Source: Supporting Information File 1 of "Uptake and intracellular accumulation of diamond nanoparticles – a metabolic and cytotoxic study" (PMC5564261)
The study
The authors expose human osteoblast-like SAOS-2 cells to nanodiamonds that differ in production method, size and surface chemistry. They measure metabolic activity and cell number, and film cells with the particles.

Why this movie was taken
It is one of two films comparing the same 5 nm (nominal) detonation nanodiamonds with different surfaces. Here they are NR-5, used as received (surface described as hydrogen-terminated, with some oxygen states; positive zeta potential), at 10 µg/mL (3 µg/cm2). The other film uses air-annealed, oxidised particles. Cells were seeded on a glass-bottom dish 24 h before the particle medium was used, and kept at 37 °C and 5% CO2. Single panel, phase contrast, 40× objective; no fluorescent marker is described, so colours report no label. Images were taken every 2 min for the first 6 h, then every 10 min. The printed clock (apparently h:min) runs from 00:00 to 50:10; whether zero is the exact moment of particle addition is not stated. Scale bar 50 µm.

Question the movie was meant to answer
How do the cells and these particles interact over time, and what happens, if anything, to the cells' shape, movement, division and survival?

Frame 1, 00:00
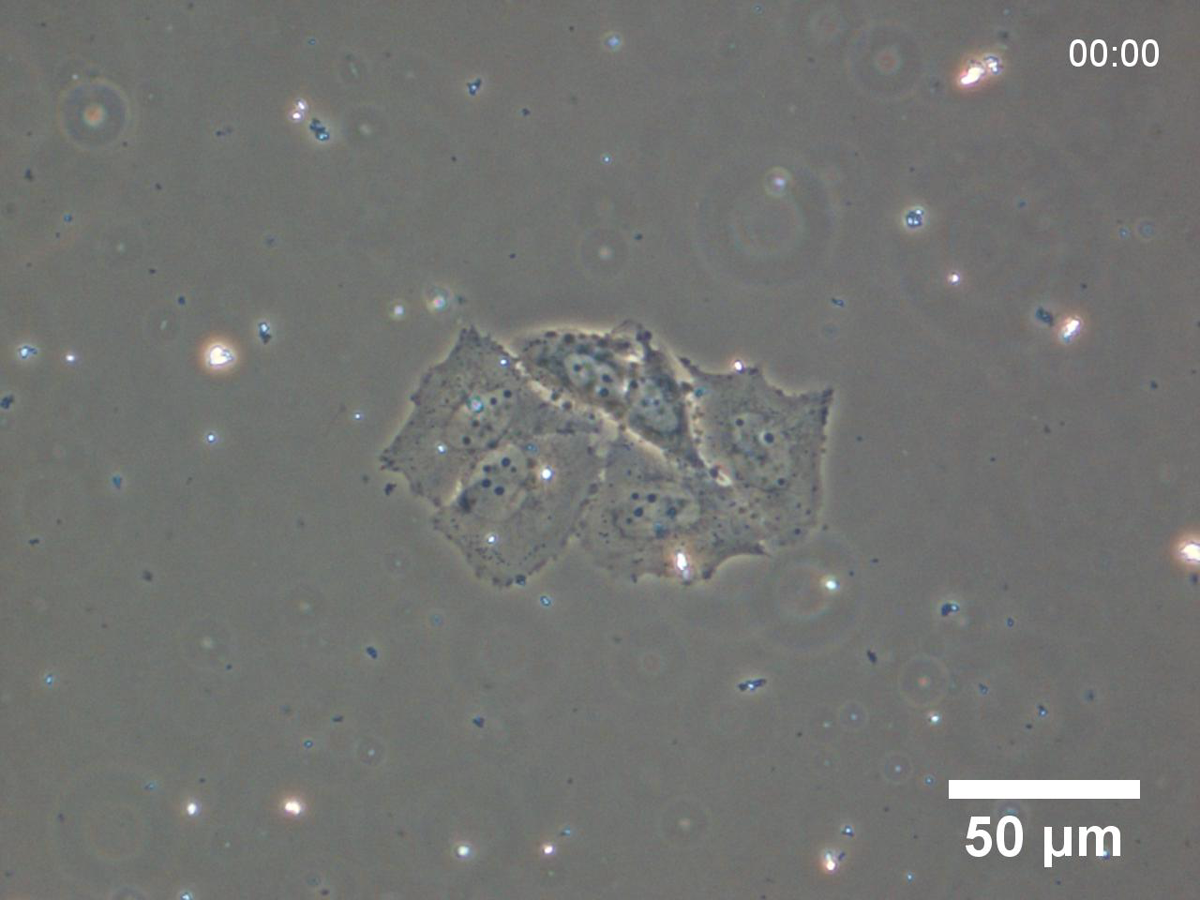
SAOS-2 cells, a human osteosarcoma line with osteoblast-like behaviour, grow here as a small adherent island of about six cells. They grip the glass through integrin adhesions, explore it with actin-driven lamellae, and normally crawl, divide and take up material by endocytosis or macropinocytosis. At the start they look healthy: most are thinly spread, with scalloped, spiky free edges suggesting tension between adhesion points, and their pale oval nuclei hold several dense nucleoli, consistent with active ribosome production. The two cells at the top of the island are thicker and more compact, with phase-dense granules around their nuclei; they may be recent sisters or simply less spread. No cell is rounded for mitosis or blebbing.

A single 5 nm diamond is far below optical resolution, so the specks scattered over the glass are probably micrometre-scale agglomerates, formed as particles clump in salty, protein-containing medium. Some still lie out of focus, apparently suspended above the cells, so sedimentation is probably still delivering material. A few bright clumps overlie cells, but phase contrast cannot tell whether they are attached or internalised, and small dark granules could be ordinary vesicles. The experiment now asks whether the cells gather and engulf this material, and whether loading alters their spreading, migration, division or survival.

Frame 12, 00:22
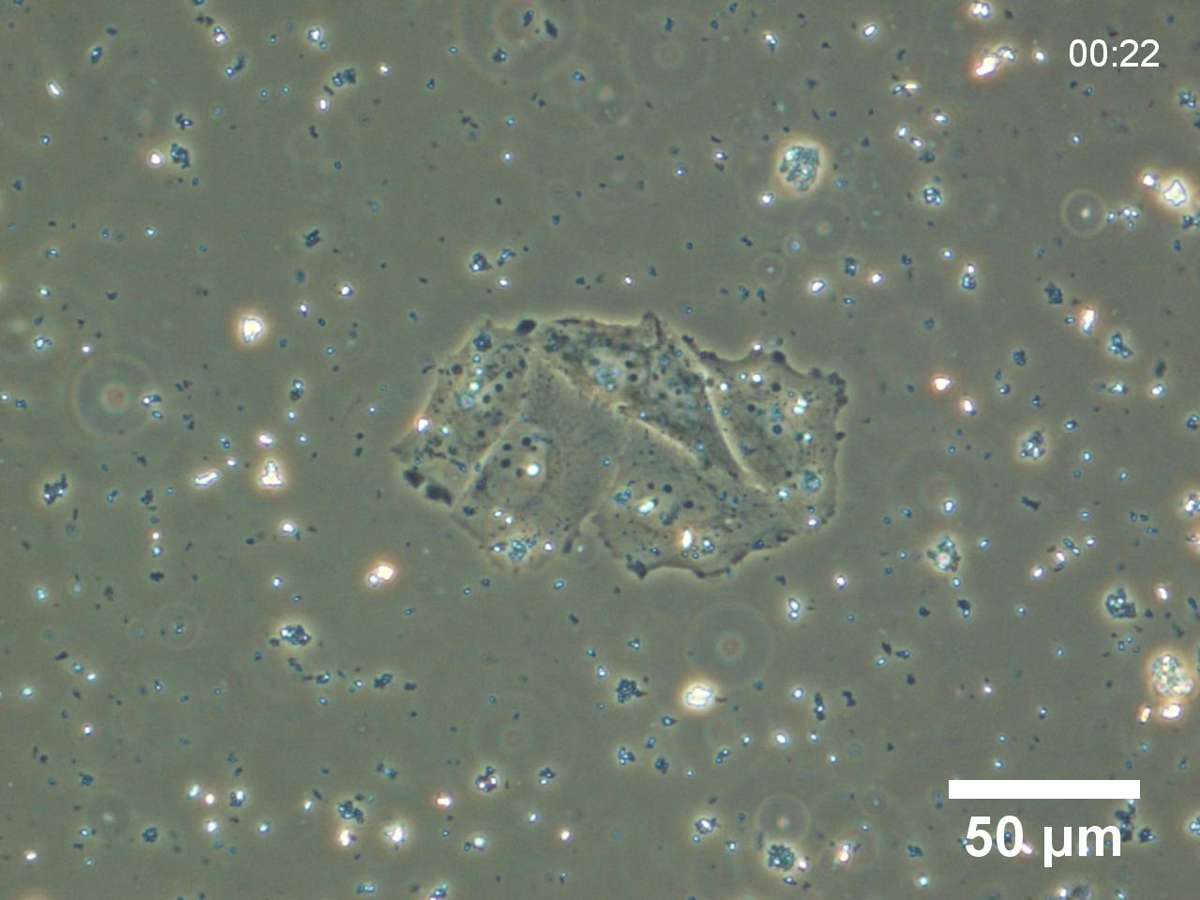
Sedimentation is now setting the dose: agglomerates rain onto cells and glass alike, and out-of-focus clumps become sharp as they land. The steady rise supports the earlier guess that material was still settling, and suggests that zero lies soon after particle addition. Most landed clumps then hold their places on the glass, so adhesion there seems to outlast Brownian jostling.

The cells now carry many more bright specks, mostly delivered from above. No cleared zone surrounds the island, so the cells have not visibly harvested the glass.

Dark lobes build up along the free margins by about 00:08, at one outer corner and then along the opposite side. They are smooth, lack the bright cores of landed clumps and change shape between frames, so they are probably thick actin ruffles on active lamellae, although trapped agglomerates could add to them. The thicker upper cells appear flatter, with softer borders, perhaps through continued spreading. The island otherwise keeps its footprint, with no rounding, blebbing or detachment, so this early load causes no visible acute damage. Contact is clear; uptake is unproven.

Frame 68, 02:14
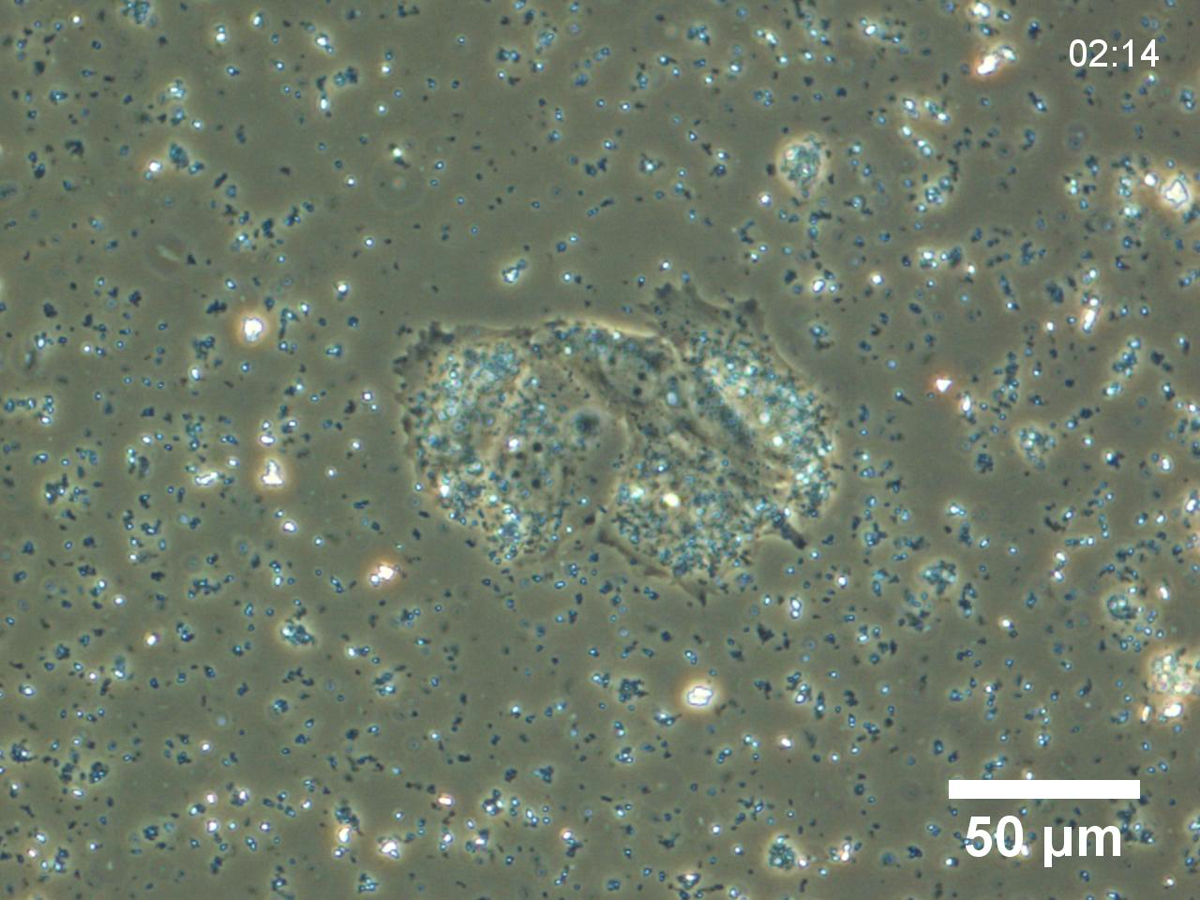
The cells now carry far more material than equal areas of nearby glass, roughly three times the coverage, so sedimentation alone no longer explains their load. Glass coverage keeps rising, but the outer and lower cells become packed with granules, mostly between about 00:40 and 01:56. Some clumps next to the upper margin disappear and a sparse strip remains there, which hints at local harvesting. Probably the membrane captures agglomerates and actin flow carries them inward, with endocytosis or macropinocytosis taking in some; surface and internal particles still cannot be separated here.

The dark marginal lobes appear, shift and vanish within tens of minutes, as actin ruffles do and stuck agglomerates would not. By 01:56 the upper edge extends a pointed process, and by 02:14 a broad, ragged lamella. The bright ridges between cells soften as borders rearrange. Nuclei and nucleoli remain visible in the less loaded cells, and no cell rounds up, blebs or detaches: heavy loading has not stopped protrusion.

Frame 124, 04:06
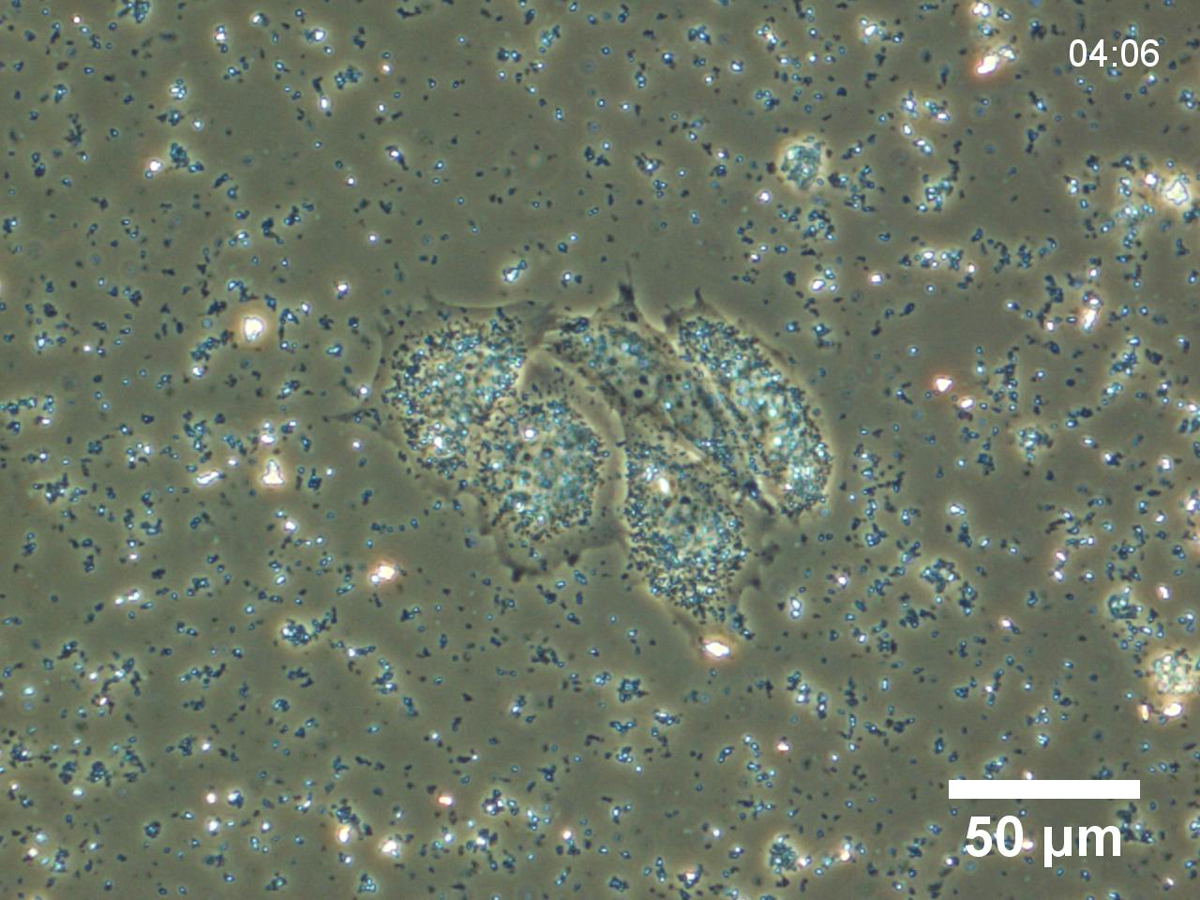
The lower cell now shows direct harvesting. From about 02:32 it extends a pointed process from the island toward a large bright clump. The process's dark tip still ends roughly 10 µm short at 03:48, and the clump stays put until about 04:00. It then turns and creeps, and between 04:04 and 04:06 jumps about 10 µm, ending 13 µm nearer, at the cell's tip. Neighbouring clumps stay still, which argues against fluid flow or drift. Probably thin membrane beyond the visible tip bound the clump, tension built up, and it came away from the glass; a jump of at least 5 µm/min looks more like elastic recoil than steady actin retrograde flow. It is still at the margin, so this is capture rather than proven engulfment.

Elsewhere the cells sort their load: granules pack the thick cell bodies, while the thin lamellae on the left-hand cells stay almost bare, as expected if cargo is carried inward. Glass coverage rises by only about a quarter, so settling has slowed.

The upper-right lamella has retracted, and bright borders sharpen again as cell bodies become more distinct. Nucleoli remain visible in the central cells. Nothing rounds, divides or blebs, so loaded cells still protrude and exert force.

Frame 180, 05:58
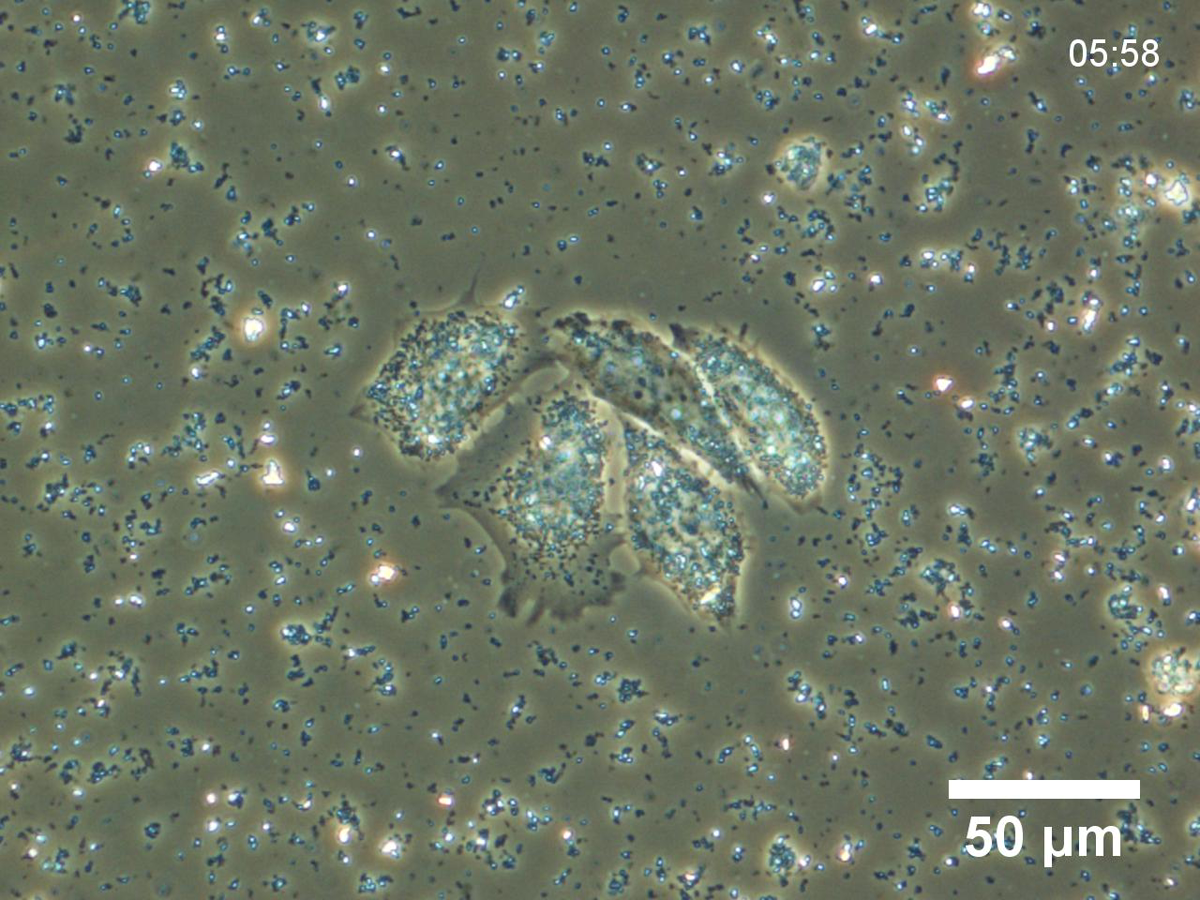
The cells keep harvesting while their lamellae are redistributed. The lower cell hauls its captured clump about 10 µm further by 04:24, pushes a dark, ruffled process past it, and retracts that process by about 05:40. The clump now lies within the cell's outline and creeps only about 4 µm more, as if retraction delivers cargo to the thicker body and transport then slows; it may still be on the surface. A second capture supports this mechanism: a clump above the left-hand cell stays still until 05:46, jumps about 4 µm within 2 min, and has moved about 7 µm to that cell's margin by 05:58, after a process rose nearby. Both captures thus begin abruptly.

The left-hand cell draws in and parts from its lower neighbour, which from about 04:44 spreads a broad fan with a ruffled edge. Contact loss probably freed that margin to protrude, though its own pull may have broken the contact. Its lamella stays sparsely loaded. Brighter halos suggest the other cell bodies are thickening, but none divides, blebs or detaches.

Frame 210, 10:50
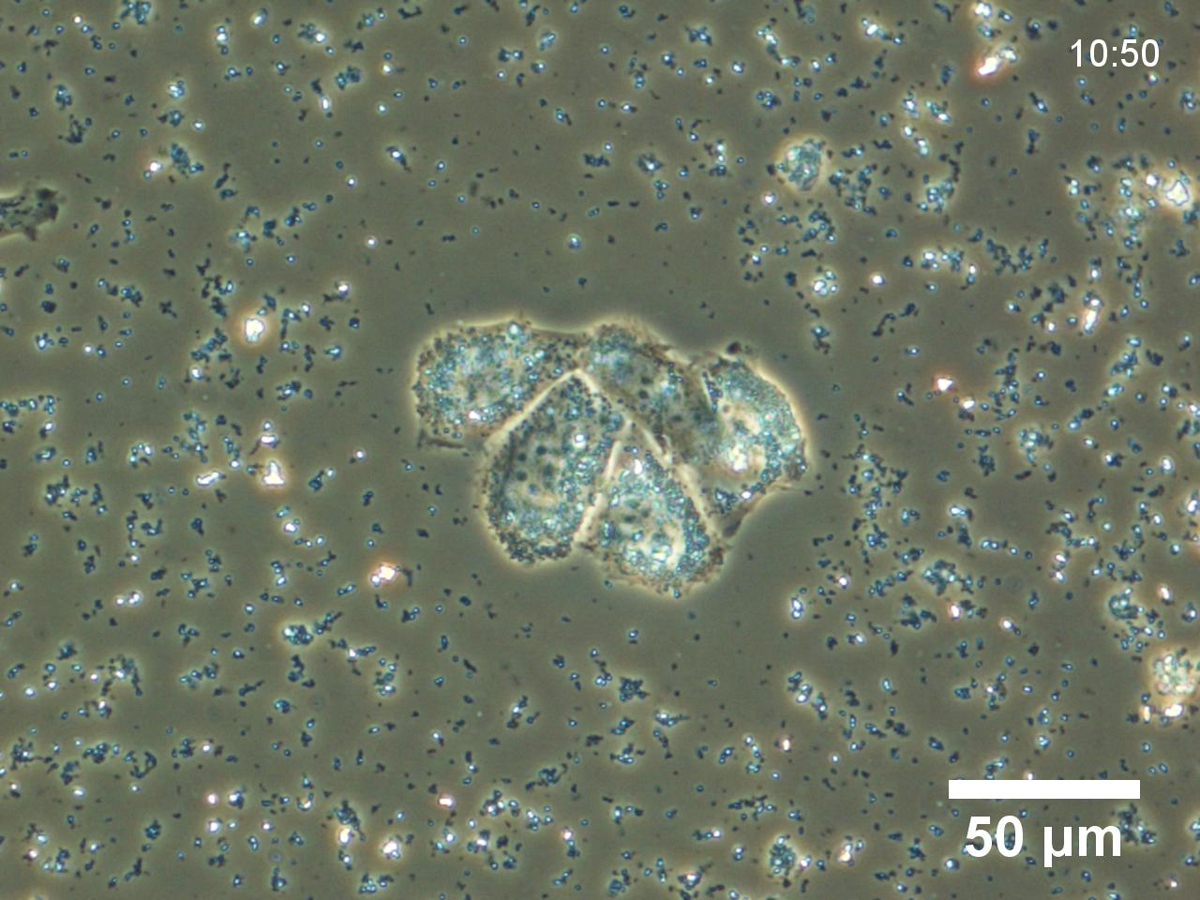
The cells have pulled back into a compact island and are now sorting their cargo. The lower-left cell's fan persists to about 07:30, then retracts by 09:10, leaving nearly bare glass; material under it was probably swept inward. The left-hand cell rebuilds contact with the upper cell, first through a thin bridge near 07:30 and then a broad junction by 10:50, so the earlier parting was temporary. Its captured clump reaches the cell's upper edge by 06:40 and then blends into the load.

Oval nuclei with dark nucleoli emerge within the granules, in the right-hand cell from about 07:30 and later in both lower cells, with bright granules gathering beside some of them. Exclusion from the nuclear region supports internalisation, probably with dynein carrying endosomes toward perinuclear lysosomes, as known for other cargo; surface clearing remains possible.

Dark ruffles still come and go at the margins. The two central cells overlap so closely that only five outlines stand out, but that central mass still holds two sets of nucleoli, so the island probably remains at six cells. None divides or dies, so the compaction looks like contraction and renewed cell-cell contact rather than evident toxicity.

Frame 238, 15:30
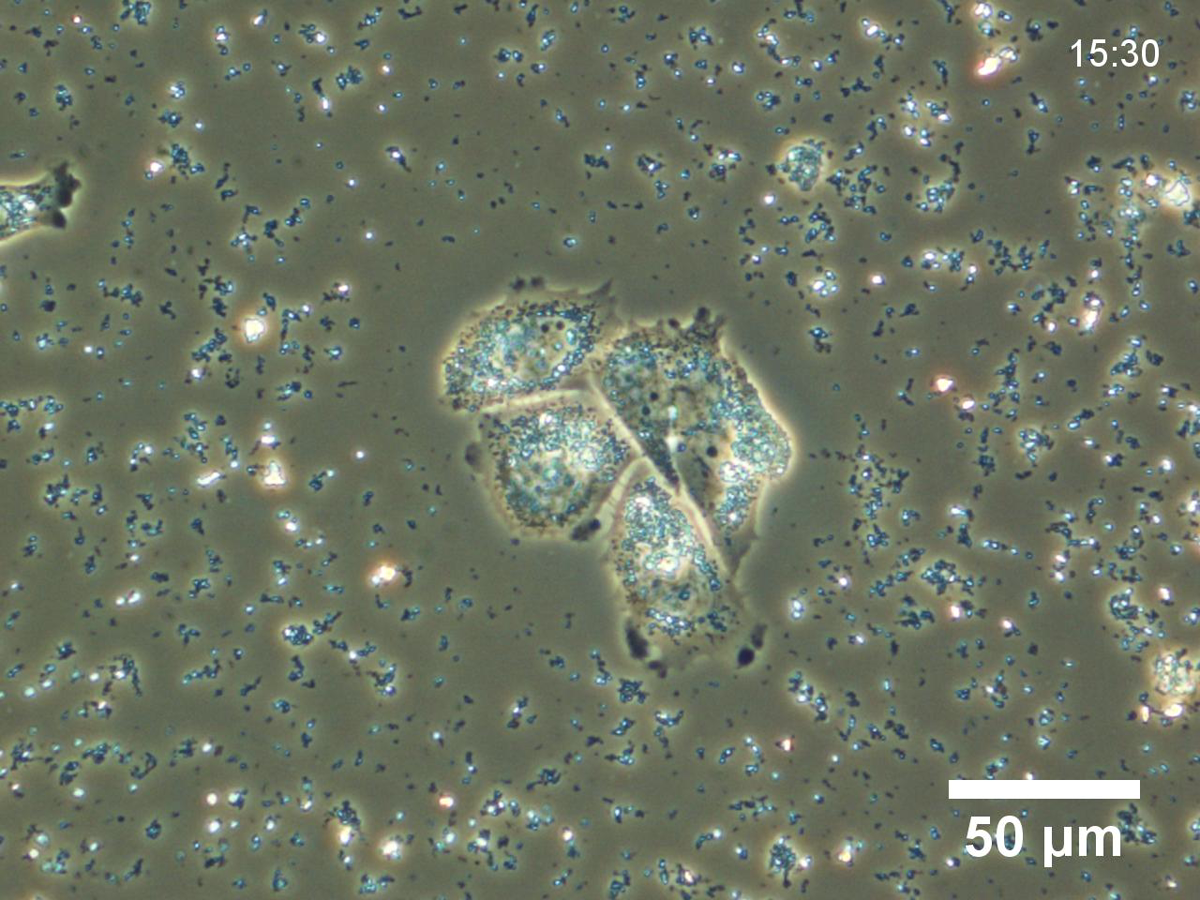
The loaded cells remain motile, and the island loosens without breaking apart. The lower cell pushes a lamella outward, its front advancing roughly 18 µm as its granule-filled body lengthens and follows. Dark ruffles flicker along its front, probably fed by actin assembly, but have not yet visibly moved the clumps just ahead. The cleared glass around the island probably limits further harvesting to cells that reach this far.

Between cells, pale gaps crossed by thin strands widen from about 11:40 and partly narrow by 15:30, as if junctional tethers or retraction fibres hold while the cells pull. The central cell spreads against the right-hand one, blurring their border; overlap is likely.

Granules later cover the lower-left nucleus as that cell compacts, so nuclear exclusion is not stable and is weaker evidence for uptake than I suggested. A neighbour at the left edge of the field extends a process until about 14:00, then retracts it by 14:40. No division or death is visible.

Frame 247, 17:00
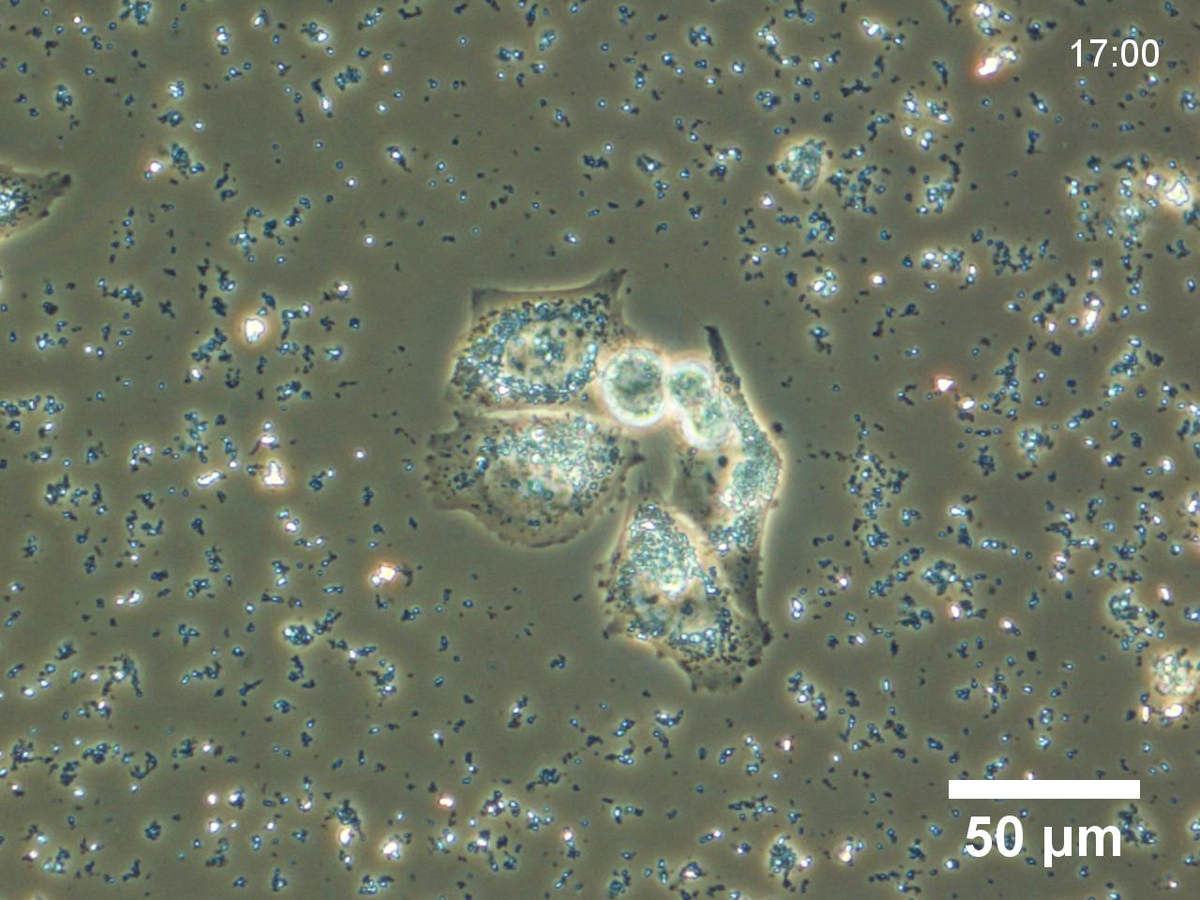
Two cells in the centre of the island round up, probably to divide. The right-hand one swells into a compact body by about 16:30, is bright-rimmed by 16:40, and at 17:00 is a pair of smaller lobes. The left-hand wedge-shaped cell is still spread at 16:40 but is a sphere about 18 µm across by 17:00, its tail gone and bare glass left behind. Mitotic rounding normally combines adhesion loss, cortical actomyosin tension and osmotic swelling, and the paired lobes would fit cytokinesis. Near-synchronous entry suggests sisters, and their separation into two bodies confirms that the overlapping centre held two cells. Death with large blebs remains possible until daughters respread.

Their neighbours do not follow. The lower-left cell rebuilds its fan behind a dark ruffle, spreading mostly by 16:20, and the lamella stays sparsely loaded after the ruffle fades. Granules in the upper cell ring a visible nucleus. If this is division, heavily loaded cells can still reach mitosis.

